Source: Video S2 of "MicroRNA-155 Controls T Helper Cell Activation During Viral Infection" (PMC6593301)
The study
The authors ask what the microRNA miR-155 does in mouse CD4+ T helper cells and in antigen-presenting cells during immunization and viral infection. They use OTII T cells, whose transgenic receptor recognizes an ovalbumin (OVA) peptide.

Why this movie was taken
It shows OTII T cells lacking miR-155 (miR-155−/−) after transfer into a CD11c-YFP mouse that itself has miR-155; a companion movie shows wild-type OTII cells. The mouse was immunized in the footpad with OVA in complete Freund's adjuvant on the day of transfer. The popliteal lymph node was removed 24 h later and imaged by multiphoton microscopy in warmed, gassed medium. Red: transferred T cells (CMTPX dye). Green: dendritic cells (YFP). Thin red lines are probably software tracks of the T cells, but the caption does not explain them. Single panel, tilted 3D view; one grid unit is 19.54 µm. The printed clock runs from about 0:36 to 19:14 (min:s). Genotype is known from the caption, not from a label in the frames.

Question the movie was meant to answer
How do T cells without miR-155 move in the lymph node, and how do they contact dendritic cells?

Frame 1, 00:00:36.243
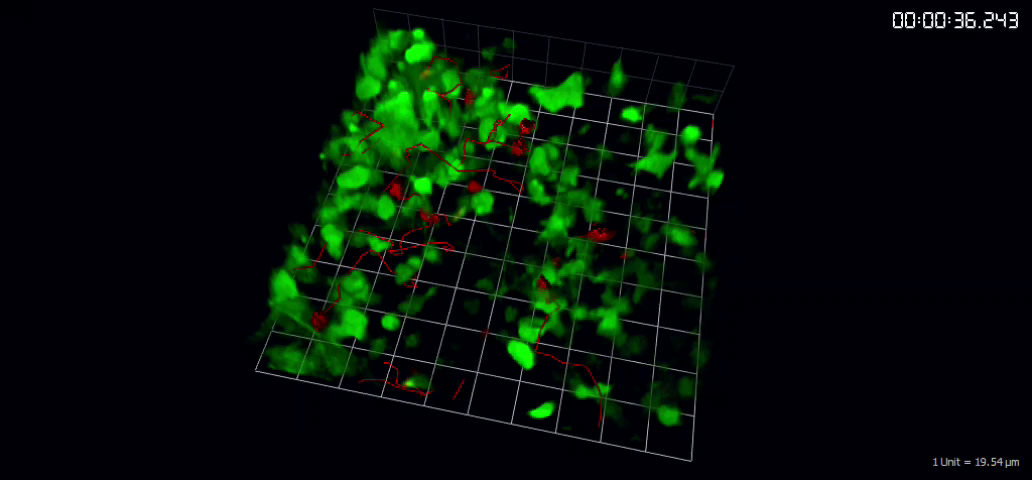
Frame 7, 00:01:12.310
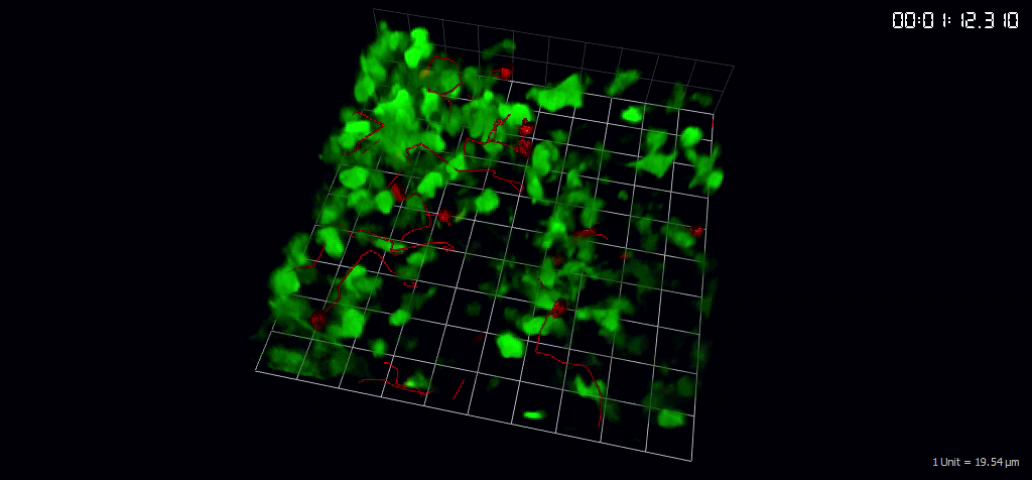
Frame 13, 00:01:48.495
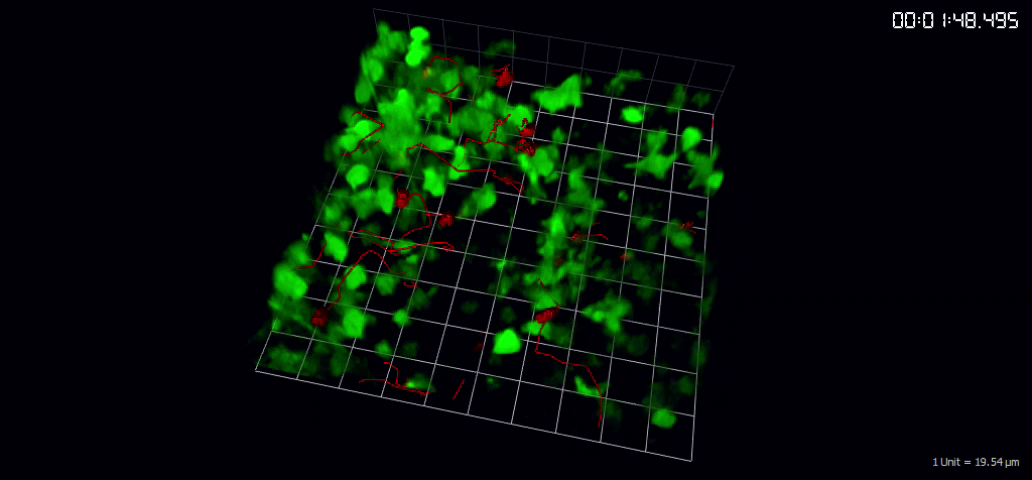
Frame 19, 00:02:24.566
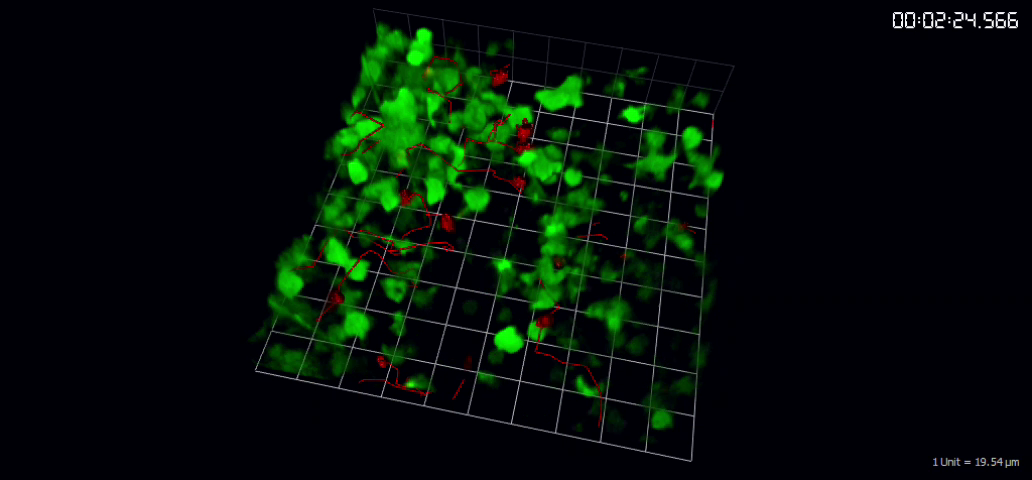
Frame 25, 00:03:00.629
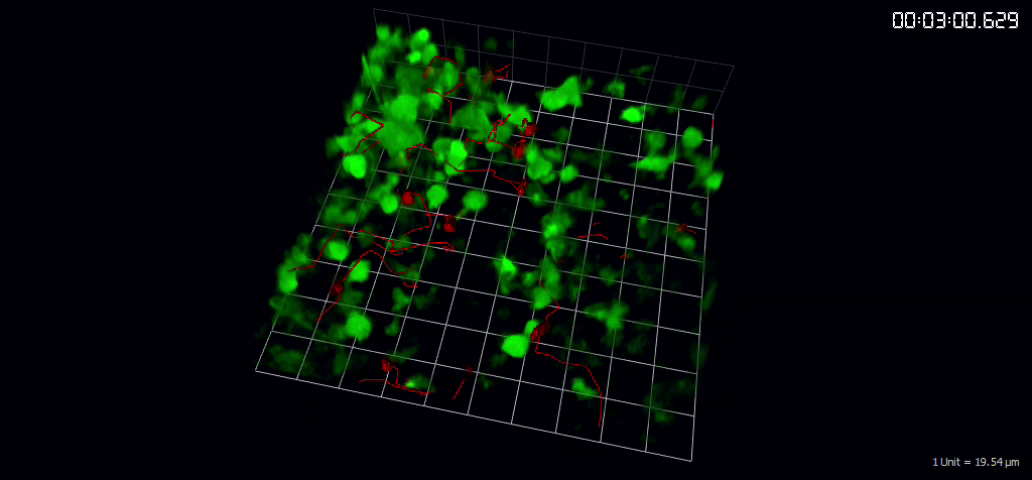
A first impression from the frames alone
The dendritic cell carrying both CMTPX and YFP signal stays in place and is repeatedly visited by T cells. Seen: this dendritic cell keeps almost the same position throughout, with a patch positive in both channels from the first frame. T cell signal comes beside it several times (about 3:36-6:37, 9:37-12:01, 15:38, 17:26-19:14), while many other dendritic cells move and are touched briefly. Known: dendritic cells can take up T cell membrane or debris, and T cells can exchange membrane with antigen-presenting cells. Inference: material from T cells may mark a dendritic cell with a history of strong contacts, so the patch and the repeat visits could share a cause. Alternatives are autofluorescence, a T cell fragment lying above or below it, or one T cell moving in and out of the imaged depth.

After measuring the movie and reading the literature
One T cell lingers beside a yellow-spotted dendritic cell
A nearly still green dendritic cell at the image edge shows a small yellow spot, but a drawn tracking line crosses the spot and its "repeated visits" look like one T cell that arrives, slips from view, circles and leaves, so the movie cannot link spot and visits.

Tests that this claim needs and that cannot be run come first: single optical sections, emission spectra, a node without transferred T cells, and a comparison of many double-positive with single-positive dendritic cells. The movie offers one such dendritic cell in a tilted, compressed projection.

What is seen. Near the lower edge a YFP-positive cell stays within about 1 um for 19 min, which is ordinary, since six other green spots are about as still. It shows a yellow patch from the first frame, the only site yellow in at least half of the time points. Equally green pixels elsewhere carry far less red, so general YFP leakage does not explain it.

What weakens the patch. The drawn path of the neighbouring T cell runs through the same pixels. I first took the red as belonging to the cell because its remainder, after subtraction of the static image, moved with the YFP core (r = 0.65 and 0.61). Without the last three time points this falls to 0.29 and 0.01, although step-to-step changes still correlate at about 0.6. Outside the static red mask the cell has no red excess. The drawn line is now the largest single candidate, about 40%; taken-up T cell material, a fragment at another depth, and autofluorescence share the rest.

What the visits are. A T cell comes from the upper left, reaches the dendritic cell about 4:48, vanishes at 7:13-8:25, and is back at 9:01 about 2 um from where it was lost. It passes beneath, fades around 14:25-15:02, reappears, rounds the left side and leaves. One continuous path by one T cell fits best. The signal up to 19:14 is that cell departing.

Fairness to the first reader. After correcting for local T cell density, red is near this site more often than expected: 13 of 31 time points, first of 27 spots by residual. But another spot, not flagged as persistently yellow, scores the same, and here the count probably reflects one T cell. The patch precedes the contact, and its red does not rise afterwards.

The wild-type movie does not repeat it: its yellow dendritic cell brightens and dims with pressing T cells. The paper's Figure 4 plots interaction times that include mutant contacts of 17-19 min, so a long contact is within its range. Transfer of OTII T cell material to antigen-presenting cells is already published. The lingering contact is a case of a known kind; the proposed cause is untested.

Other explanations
1. T cell material or debris taken up by the dendritic cell (about 25%). For: localized, step-to-step co-movement, present without the T cell. Against: slow co-movement vanishes without the last three time points; no section, spectrum or untransferred control.
2. T cell fragment or dim T cell above or below (about 20%). For: tilted projection; a T cell in front hides the green, which falls to 4-12. Against: the patch stays 19 min.
3. Autofluorescent granule (about 15%). For: small, steady, present before contact. Against: same weak evidence that it belongs to the cell; no control.
4. Several T cells visiting a special dendritic cell (about 15%, rival to the one-cell path). For: first after density correction. Against: one continuous path; (518,115), not detected as persistently yellow, scores the same.
5. Uniform YFP bleed-through: rejected as main cause.

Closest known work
Nearest, opened in passages: PMC6128830. OTII T cells leave microvilli-derived particles on cognate antigen-presenting cells, and T cell receptor appears on dendritic cells in vivo. Same: possible T cell material on dendritic cells. Differs: flow cytometry, microscopy on bilayers, particles of 20-500 nm; here an unproven patch of a few um with a cytoplasmic dye.
PMC6682365 (opened in passages): OT-II contacts with migratory dendritic cells in popliteal nodes, stable and unstable. Differs: no marked dendritic cells or miR-155 in the passages read.
PMC6743022, PMC5775504 (search openings only): moving and arrested T cell contacts. PMC8231098, PMC6682677 (search openings only): membrane transfer.
Left as new: nothing established; only one anecdotal pairing of a yellow spot with a lingering T cell.

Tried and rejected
Checks used a wrong crop. Whole-field phase correlation gave zero shift and is not trusted because the fixed grid probably dominates; stationary spots were used instead. My first reading that the red moves with the core was weakened by removing the last three time points. Patch red showed no significant trend over time (Spearman -0.40, p = 0.09), so no build-up was found. Patch red and green correlate 0.62, ambiguous because compression can couple them. The first visit test (15 of 31, or 20 with a larger mask) included track pixels and was replaced by 13 of 31. Not possible here: single optical sections, emission spectra, untransferred control, track file, more double-positive cells.

